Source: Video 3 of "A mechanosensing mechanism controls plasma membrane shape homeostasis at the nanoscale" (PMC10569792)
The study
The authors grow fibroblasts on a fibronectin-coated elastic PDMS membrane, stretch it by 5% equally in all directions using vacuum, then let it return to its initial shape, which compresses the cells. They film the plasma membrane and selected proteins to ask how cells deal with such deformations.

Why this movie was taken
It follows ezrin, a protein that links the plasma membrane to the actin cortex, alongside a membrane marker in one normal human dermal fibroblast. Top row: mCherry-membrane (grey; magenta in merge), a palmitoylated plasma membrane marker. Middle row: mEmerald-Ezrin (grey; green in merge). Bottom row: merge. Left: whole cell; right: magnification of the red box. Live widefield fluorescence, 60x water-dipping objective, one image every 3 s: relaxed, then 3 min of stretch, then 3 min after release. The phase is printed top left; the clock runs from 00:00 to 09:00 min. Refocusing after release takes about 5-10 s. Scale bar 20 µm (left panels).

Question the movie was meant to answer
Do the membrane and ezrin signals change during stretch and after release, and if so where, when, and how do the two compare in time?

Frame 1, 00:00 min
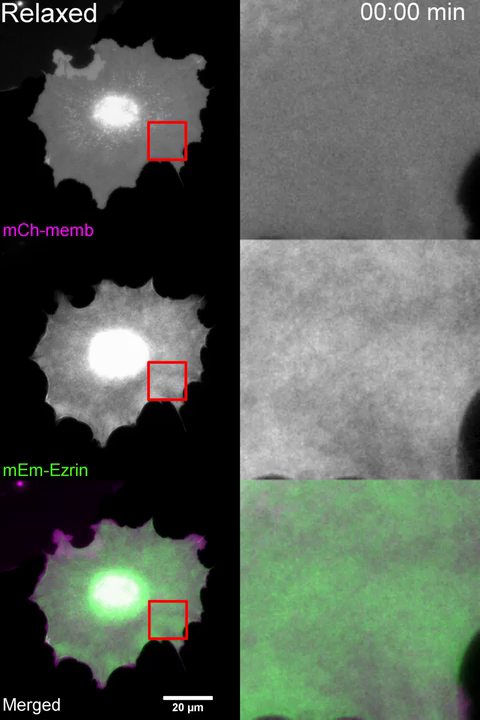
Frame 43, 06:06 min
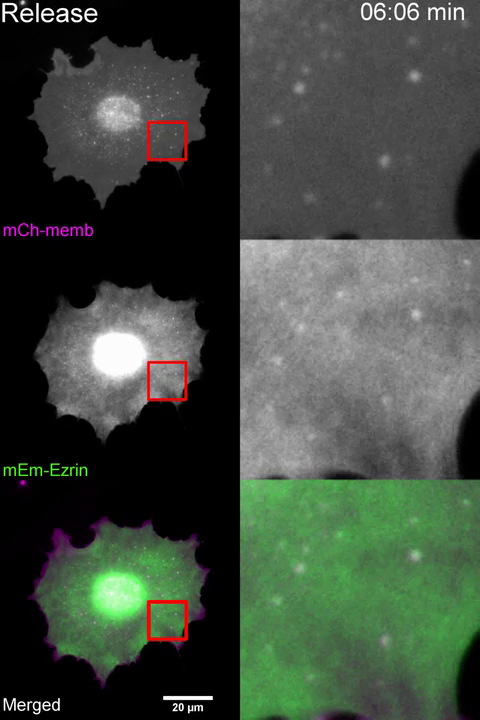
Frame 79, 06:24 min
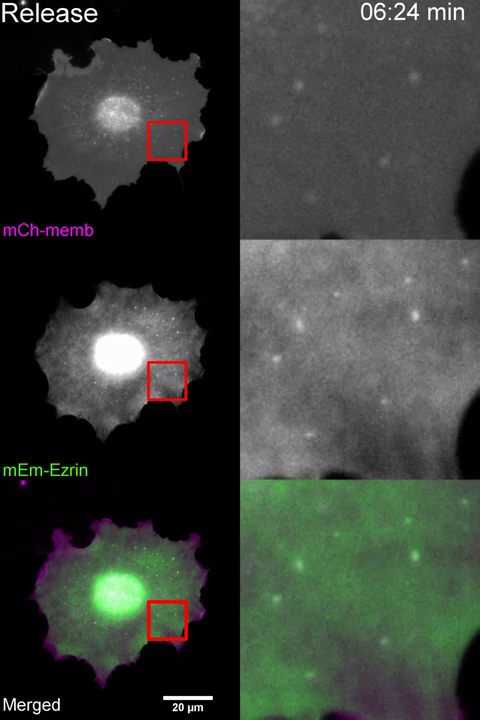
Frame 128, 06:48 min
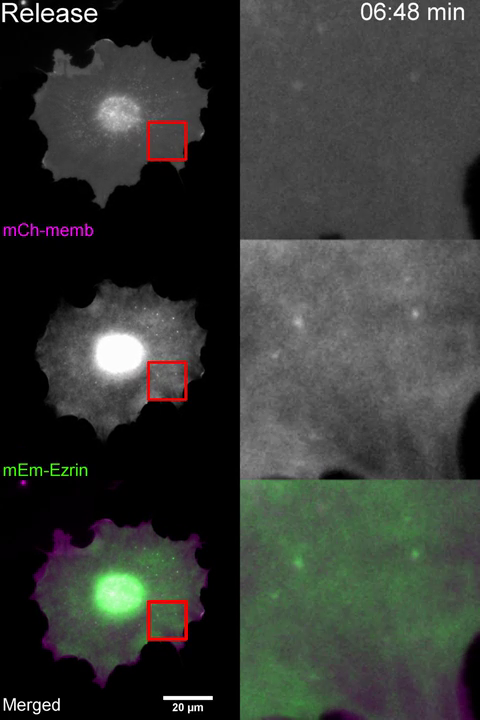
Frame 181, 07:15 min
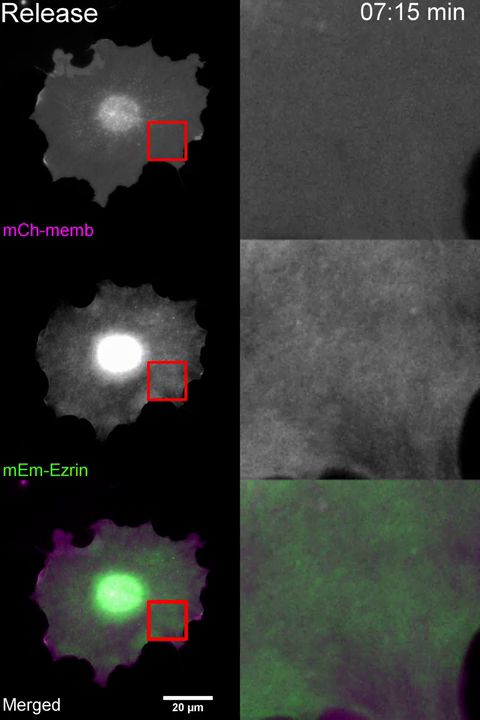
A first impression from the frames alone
Many membrane folds flatten without detectable lasting ezrin. Frames: the first release image shows about 22 membrane spots, but only about 8 later carry lasting ezrin puncta, and many weak membrane spots vanish within seconds without one. Inference: there may be two resolution routes, a fast passive relaxation of small folds and a slower ezrin/cortex-associated route for folds that survive long enough. Ezrin may mark slow folds rather than being generally required.

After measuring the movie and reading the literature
Small membrane folds vanish before visible ezrin accumulates
In one stretched-and-released skin cell, most faint membrane folds faded without a visible ezrin spot, and slow ezrin build-up plus image noise is enough to account for this without a second, ezrin-free way of flattening folds.

When a stretched fibroblast is released, its spare membrane bunches into folds seen as bright spots. The first reader saw far more membrane spots than ezrin spots and proposed that small folds relax passively while persistent ones need ezrin and the cortex. The decisive tests (ezrin loss, more ezrin cells, faster imaging) cannot be run here: there is one ezrin movie of one cell. The cause therefore stays inferred.

The observation holds in that cell. Ezrin is visible on 7 of 22 interior folds, or 6-7 of 30 with a wider mask. Folds without it are dimmer and shorter lived, with a median half-time of 6 s against 16.5 s. Among 79 folds elsewhere in the cell the trend is weaker, and none exceeds the 99th percentile alone. Focus is unlikely to be the cause, because some bright folds brighten while weak neighbours fade. A few weak spots may be false detections.

The two-route inference is not supported. Ezrin arrives late; the paper's mean peak is about 25 s. One on-rate and one off-rate, fitted to the seven brightest folds, predict 2.4% ezrin contrast on the other 21; I observe 1.4+-0.6%, and single-fold noise is 2.9%. A missing spot on a weak fold is thus expected. Half-times fit one class better than two, though 3 s sampling makes this weak.

Some results lean the other way. Weak folds fall slightly below prediction, as do the fastest 13 (0.29+-0.82 against 1.5), about 1.5 standard errors each. Ezrin tracks lifetime even at matched size (partial 0.45), as does IRSp53 in Video 4. Slow accumulation would produce this too, but a small ezrin-free group is not excluded.

The Arp2/3-inhibited cell gives indirect evidence: its weakest folds persist, with a median half-time of 160 s against about 20 s in Videos 1 and 13. Faint folds thus probably need actin. But this is one cell per condition, cell types differ, the first image of Video 14 is blurred, and half-times of 6 s or less are rare in all three (5 of 312, 10 of 291 and 15 of 281 folds). The actin movie showed no significant relation between actin and lifetime at matched size. Earlier work found that ATP depletion inhibits resorption of these structures.

The source paper reports delayed ezrin but averages ten folds per cell. What is left as new is a modest per-fold detail in one cell. Why some folds flatten within one 3 s step, and whether they lie ventrally, is open.

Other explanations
1. Two routes, passive for small folds and ezrin/cortex-dependent for persistent ones (about 12%). FOR: ezrin and half-time correlate at matched size (partial 0.45; IRSp53 0.45); the slight ezrin shortfall of fast folds; the 14 of 30 puncta at <=6 s. AGAINST: one-class fit and BIC; with the Arp2/3 inhibitor (Video 14) the weakest quartile of folds also persists, median half-time 160 s against 21 s (Video 1) and 18 s (Video 13); ATP depletion inhibited reservoir resorption. Limits: one cell per condition, no DMSO movie, Video 1 is another cell type, the 06:00 image of Video 14 is blurred, and the <=6 s group is rare in all three, so it is not directly tested.
2. Fast spots are ventral invaginations or another geometry (about 9%). FOR: both surfaces form folds. AGAINST: the source says most spots are evaginations. Untestable in widefield.
3. Mostly false detections or focus (about 6%). FOR: peaks at the same threshold without folds. AGAINST: bright folds rise while neighbours vanish.
4. Material moves from small to large folds (about 3%). FOR: strong-fold sum rises 237 to 249 in 3 s. AGAINST: weak sum falls 250 to 162 and the total falls.

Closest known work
PMC10569792 (opened; nearest): same cell, delayed ezrin at folds, actin-dependent resorption. Left as new: only that ezrin is visible on a minority of folds (7 of 22) in this cell and that these are brighter and longer lived.
PMC4490354 (opened in passages): the same structures form passively on both cell surfaces and resorb by an actin- and ATP-dependent process. No ezrin result in the passages returned.
PMC6167055 (opened in passages): ezrin does not sense negative curvature alone but is enriched through I-BAR proteins such as IRSp53. In vitro tubes and cell protrusions, no compression folds.
PMC4632591 (search entry only, not opened): cortex reforming inside and retracting blebs; an analogy.

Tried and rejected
Unmasked spot detection gave nearly as many negative as positive ezrin peaks, so locally normalised contrast with fold-free controls was used. Small search windows missed drifting spots; widened. Weak folds carry less ezrin than simple proportionality predicts (1.1 vs 3.5); the gap shrinks to 1.41 vs 2.4 once lifetime enters. First whole-cell run redone with the red box excluded.
Went against a general rule: in Video 1 larger folds lost slightly more signal in the first 6 s (rho -0.16, p=0.006) although half-times rose weakly with size (rho 0.19). In Video 2 the actin signal did not track half-time at matched size (zoom partial 0.02, p=0.95, n=18; whole cell 0.19, p=0.22, n=42). Membrane transfer to large folds: not supported.

